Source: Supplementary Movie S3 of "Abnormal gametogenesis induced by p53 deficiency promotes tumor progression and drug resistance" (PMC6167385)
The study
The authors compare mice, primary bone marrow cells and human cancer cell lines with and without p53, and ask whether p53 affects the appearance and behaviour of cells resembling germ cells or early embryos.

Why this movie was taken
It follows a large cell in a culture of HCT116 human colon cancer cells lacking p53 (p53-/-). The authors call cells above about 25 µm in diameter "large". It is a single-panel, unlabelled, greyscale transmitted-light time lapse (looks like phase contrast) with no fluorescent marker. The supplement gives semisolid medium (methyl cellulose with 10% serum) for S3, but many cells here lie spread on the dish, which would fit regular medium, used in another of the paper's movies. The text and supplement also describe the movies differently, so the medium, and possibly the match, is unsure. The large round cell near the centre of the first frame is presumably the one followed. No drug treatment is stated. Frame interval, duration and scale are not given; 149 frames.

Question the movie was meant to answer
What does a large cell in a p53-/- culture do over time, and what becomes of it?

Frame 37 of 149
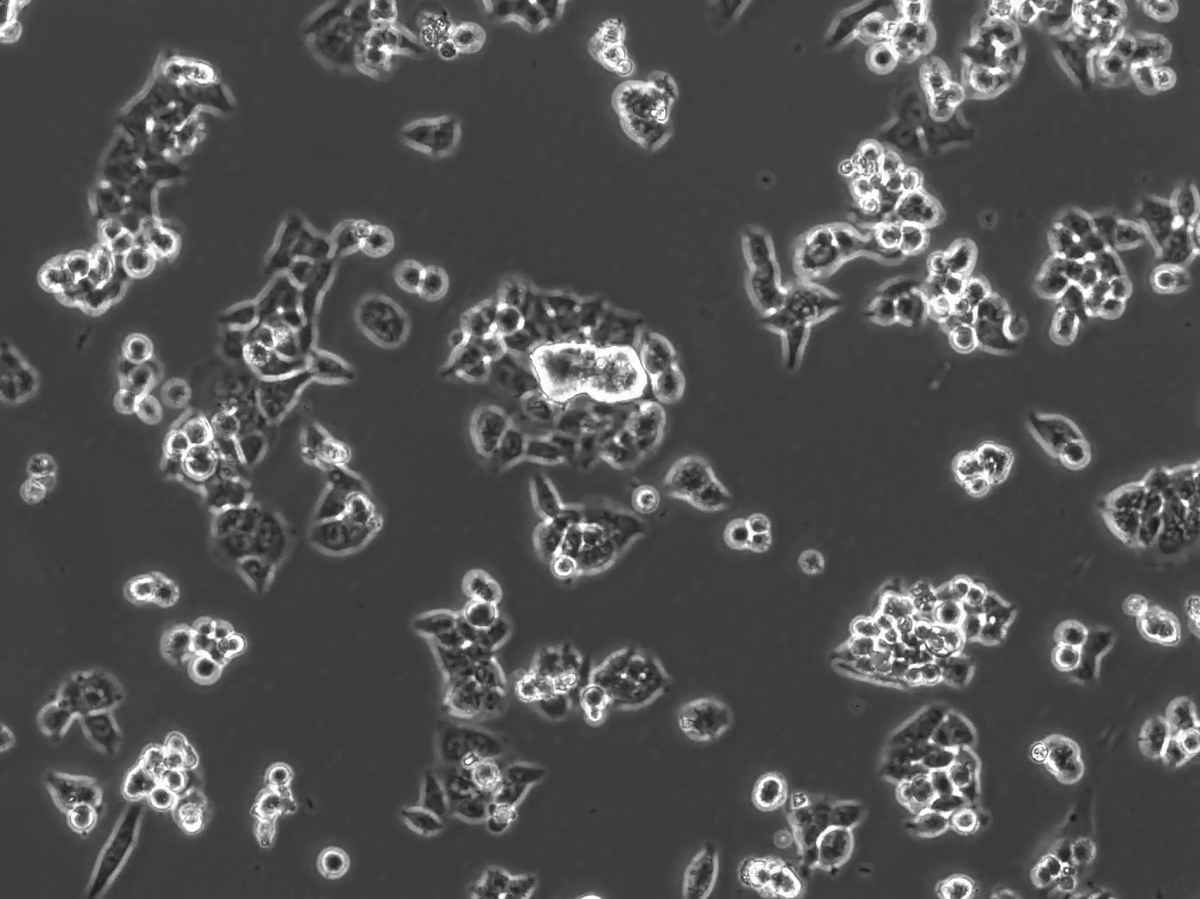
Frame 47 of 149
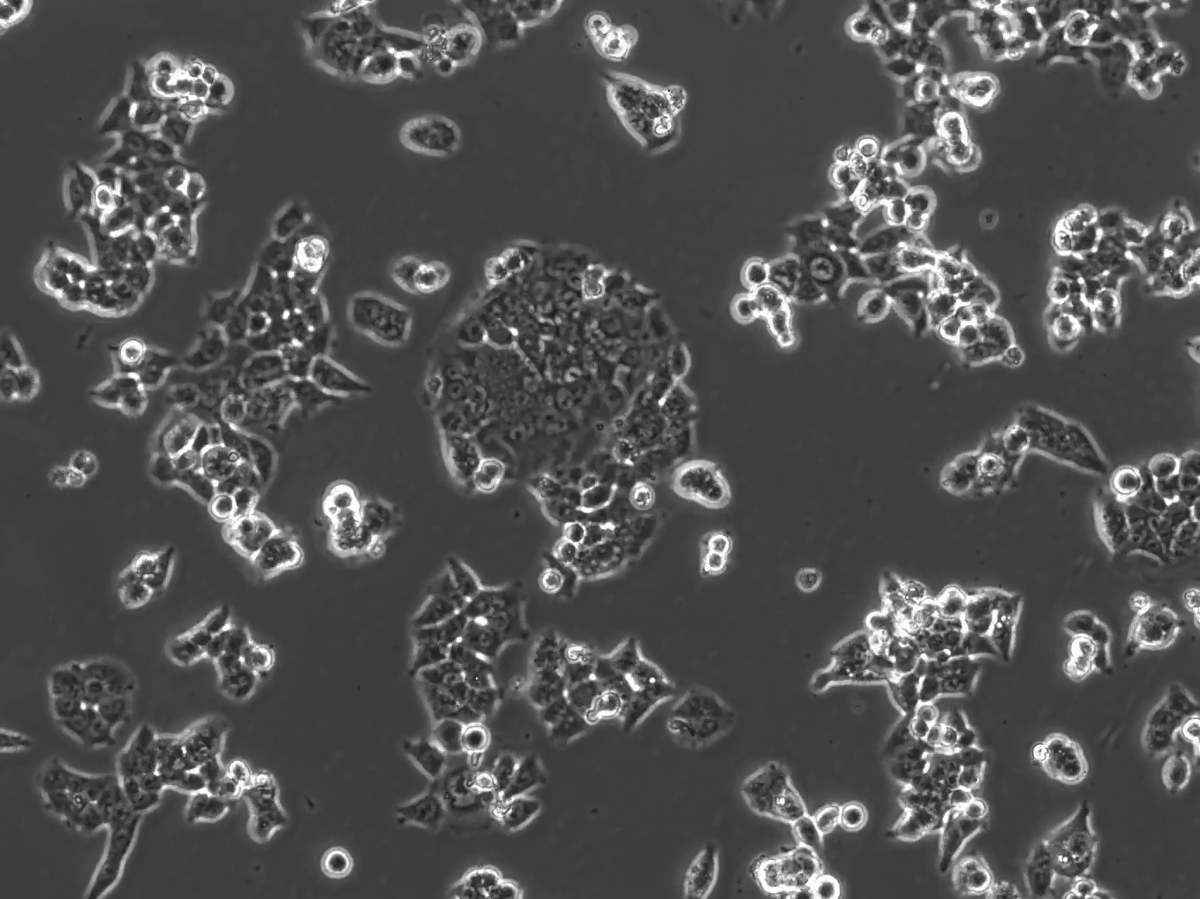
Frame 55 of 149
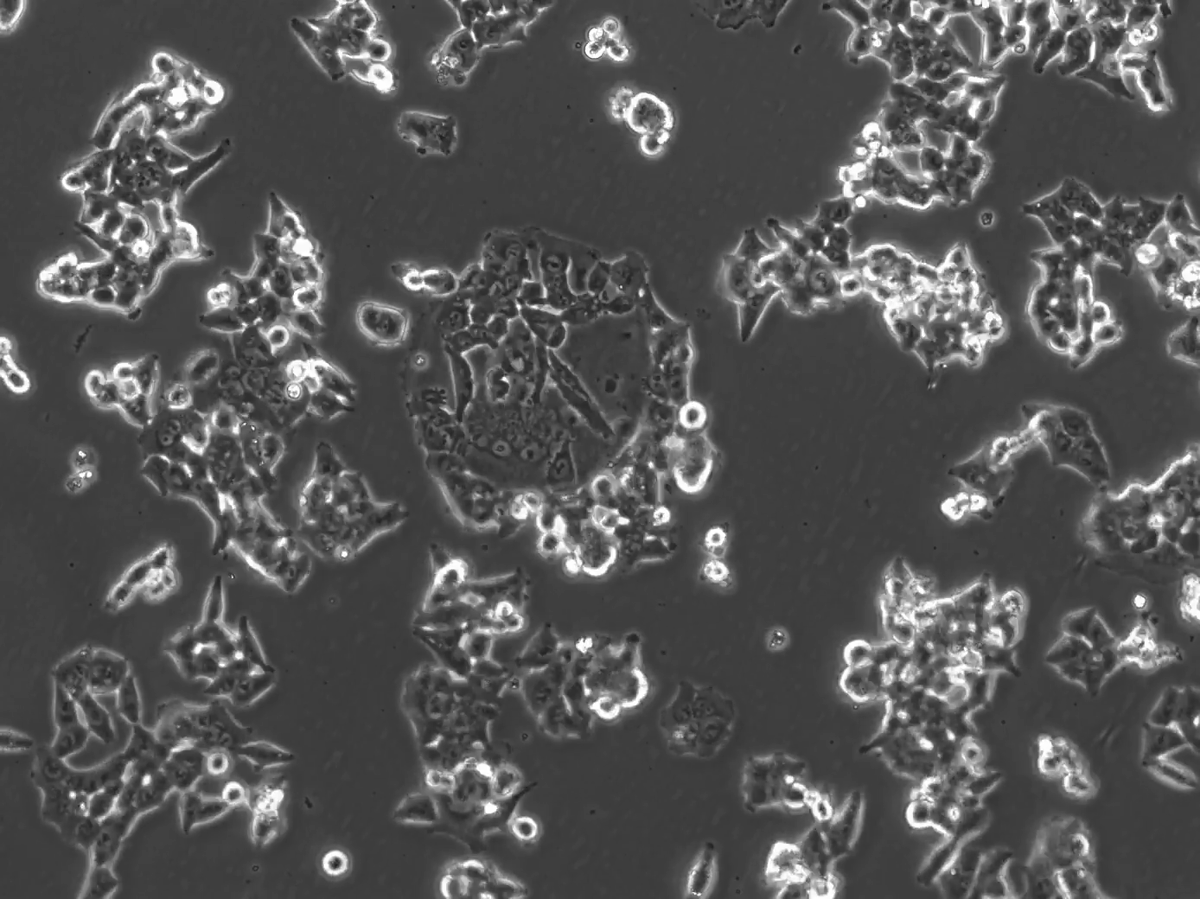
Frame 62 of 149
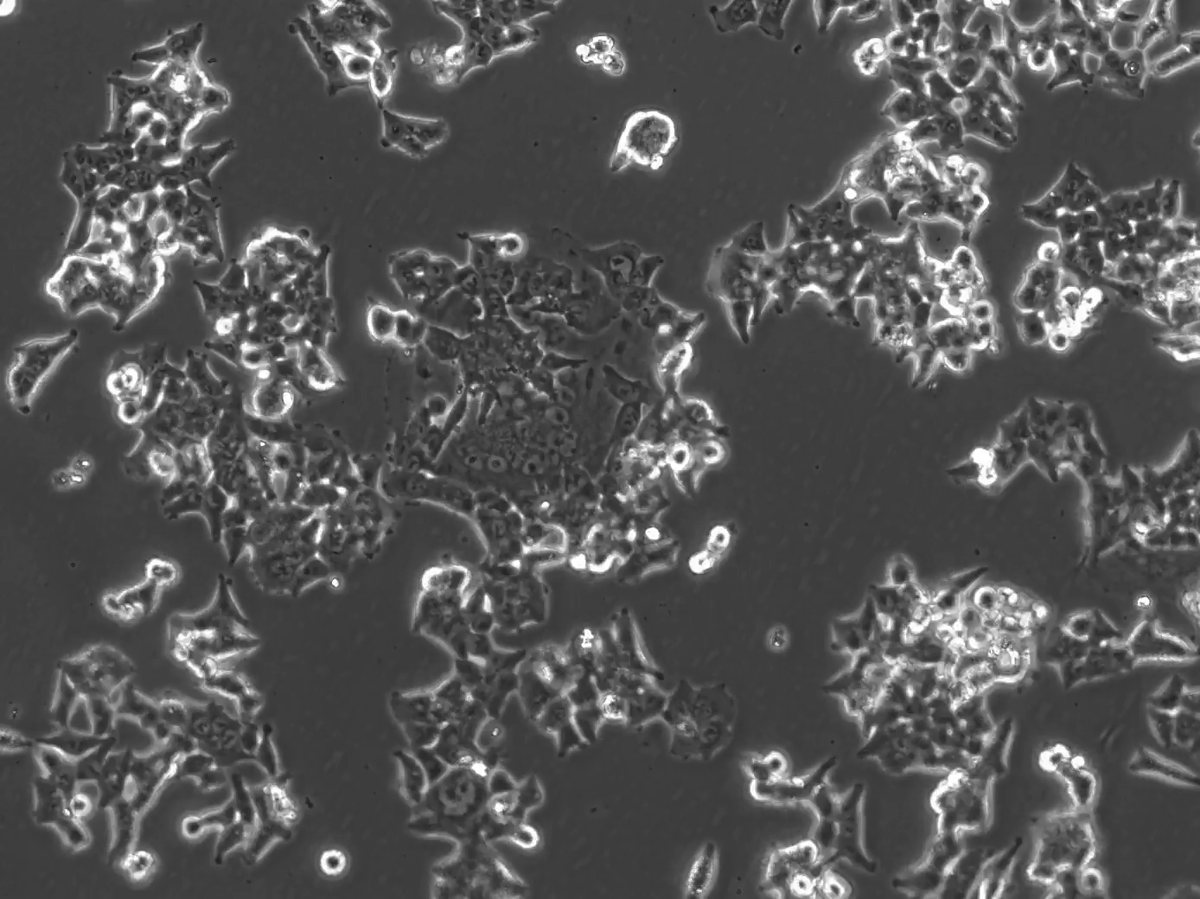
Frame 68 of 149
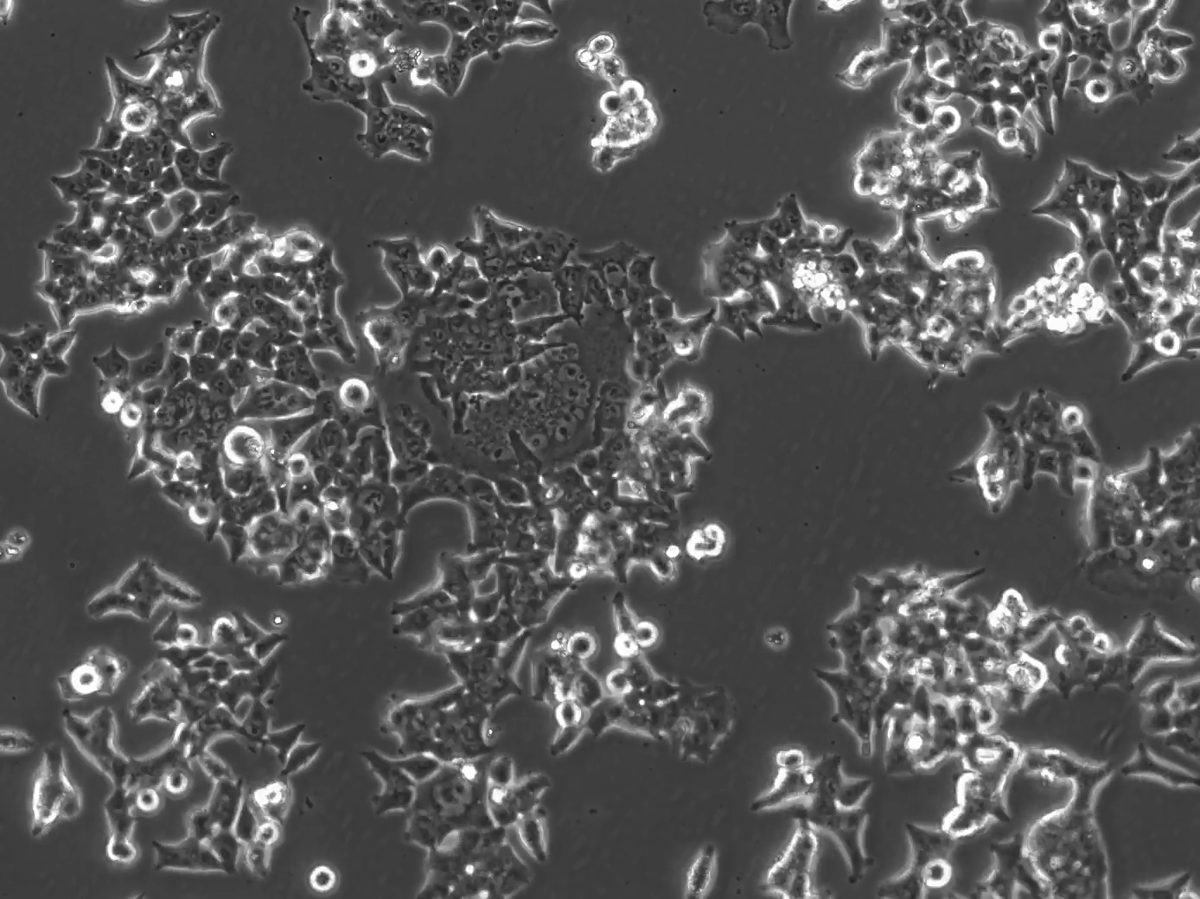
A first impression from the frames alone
The first retraction exposes a carpet of small cells, the second mainly bare dish; small cells on the territory in between go missing while nucleus-like rings increase. Seen: when the sheet withdraws at 34-37, about twenty bordered small cells surround the sphere. At 51-68 spindle-shaped and polygonal small cells lie over or under the sheet. By 77-86 almost none are visible inside the territory, and ring-like profiles rise from roughly 10-15 (62) to 20 or more (78). At 89-90 the sheet retracts and mostly bare dish appears, so the missing cells were not hidden beneath that part. Inference: they migrated out, which is the simplest reading, or some were engulfed or fused and added nuclei to the giant. The notes treat overlap and possible fusion separately; the second retraction makes this a bookkeeping test of where the cells went.

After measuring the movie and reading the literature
Where small cells around a giant cell went
One giant cancer cell balled up twice, exposing about twenty small cells the first time and partly bare dish the second; four of ten small cells followed in between joined the rim, six were lost from view, and none was seen entering the giant.

What cannot be settled comes first. This movie has no nuclear or membrane label, so in the crowded upper-left of the giant's territory, small cells leaving and small cells fusing cannot be told apart. This is one giant cell and two roundings.

The reported contrast is partly real. At frames 33-36 the giant becomes a sphere with about twenty bordered small cells around it, and 8-9% of the non-sphere footprint is dish-like. At 90-91 it is 31%, nearly all bare just right of the sphere. The left half lies under the sphere and is untested.

Both retractions (2 of 2) end in a lobed cell, as in a division that fails: dumbbell at 37, lobes at 38, re-spread by 39-43; two-lobed at 96, lobed at 97. Before the second, all rings vanish at frame 88 while the sheet is still flat, as expected if nuclear envelopes break down together. Mitosis is inferred.

Of ten isolated small cells followed by eye, four reach the rim, six are lost from view, and none is seen entering the giant. At 77-82 the giant's upper-left edge moves outward, but between 72 and 73 the bright front fades rather than visibly moving. Bright cell borders in the territory fall to about 0.02, yet a colony control falls too, though less.

The ring increase, 17-18 to 40-42, tracks a doubling of the field judged to be giant. I first read the constant density as uncovering. A further test removed that argument: a patch still covered by small cells already gives the same count. What holds is narrower: an always-visible patch gains no clear excess (6-9 before, 7-11 after), and focus changes little. Whether the added rings were the giant's own, or belonged to small cells that merged, is undecided. I put out-migration as the main fate at about 65% and some fusion at about 20%.

The source's 'Movie S1' legend, which fits this file best, says such giants release offspring and switch between round and multinuclear forms. Figs 5, 6, S3 and S4 do not count or trace cells. Labelled imaging of other giant cancer cells shows repeated mitosis without cytokinesis, small cells migrating out, and entosis (PMC9957731); p53 defects are tied to multipolar mitosis in tetraploid cells (PMC3208627). The other two movies have no comparable sheet. This is a single case of a known kind.

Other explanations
1. Fusion or incorporation of small cells in place. For: a nucleus-rich area with few internal borders (68-72) meets the giant along a bright front that fades at 72-76; blob count there stays constant; 6 of 10 followed cells vanish. Against: 0 of 10 seen entering; no gain in the always-visible patch; packed small cells remain outside the giant's upper-left edge at 80-82. About 20% that some fused.
2. Thinning or flattening makes small cells still over or under the giant invisible. For: the colony control also loses bright borders. Against: exposed dish to the right is bare. About 15% for part of the left side, which the sphere hides.
3. Death in place. For: bright debris at lower right and a brief bright profile at 56. Against: little debris in the territory. About 5% as main cause.
4. Better focus creates the ring rise. Against: sharpness barely changes and the always-visible patch is flat. About 5%.
5. Origin of the first carpet: neighbours overrun by the spreading sheet and dividing, or offspring of the lobed stage at frames 2-3. Only about six neighbours touch at 4-8, about twenty appear at 33. Undecided.

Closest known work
PMC9957731 (opened, passages), the nearest: labelled live imaging of polyploid giant cancer cells in ovarian carcinoma organoids, with repeated endomitosis without cytokinesis, small 'fecundity' cells migrating out of the host giant to form a colony, and also entosis with nuclear fusion. Same: both fates considered here. Differs: those cells are inside the host and labelled; here small cells lie over or under a flat giant, unlabelled. 
PMC6721694 (opened, passages): cytokinesis failure, fusion and multipolar division after heat, other lines. 
PMC3208627 (opened, passages): most binucleated cells, HCT116 included, enter mitosis; multipolar mitosis is commoner when p53 is defective. It concerns tetraploid cells, not giants with tens of nuclei. 
PMC5343895 (abstract opening only): irradiated p53-deficient multinucleated giants stay viable. 
Left as new: only the two-rounding comparison of what lies under one giant. A search for small cells sheltered by a giant returned nothing relevant.

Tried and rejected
Withdrawn: constant ring density as proof of uncovering, because the formerly covered patch gave the same counts while still covered. Rejected: focus change as the main cause of the ring rise; drift or repeated frames. Not done: automatic tracking of every small cell, since borders are unreadable in the crowded upper-left; 10 isolated cells were followed by eye instead.

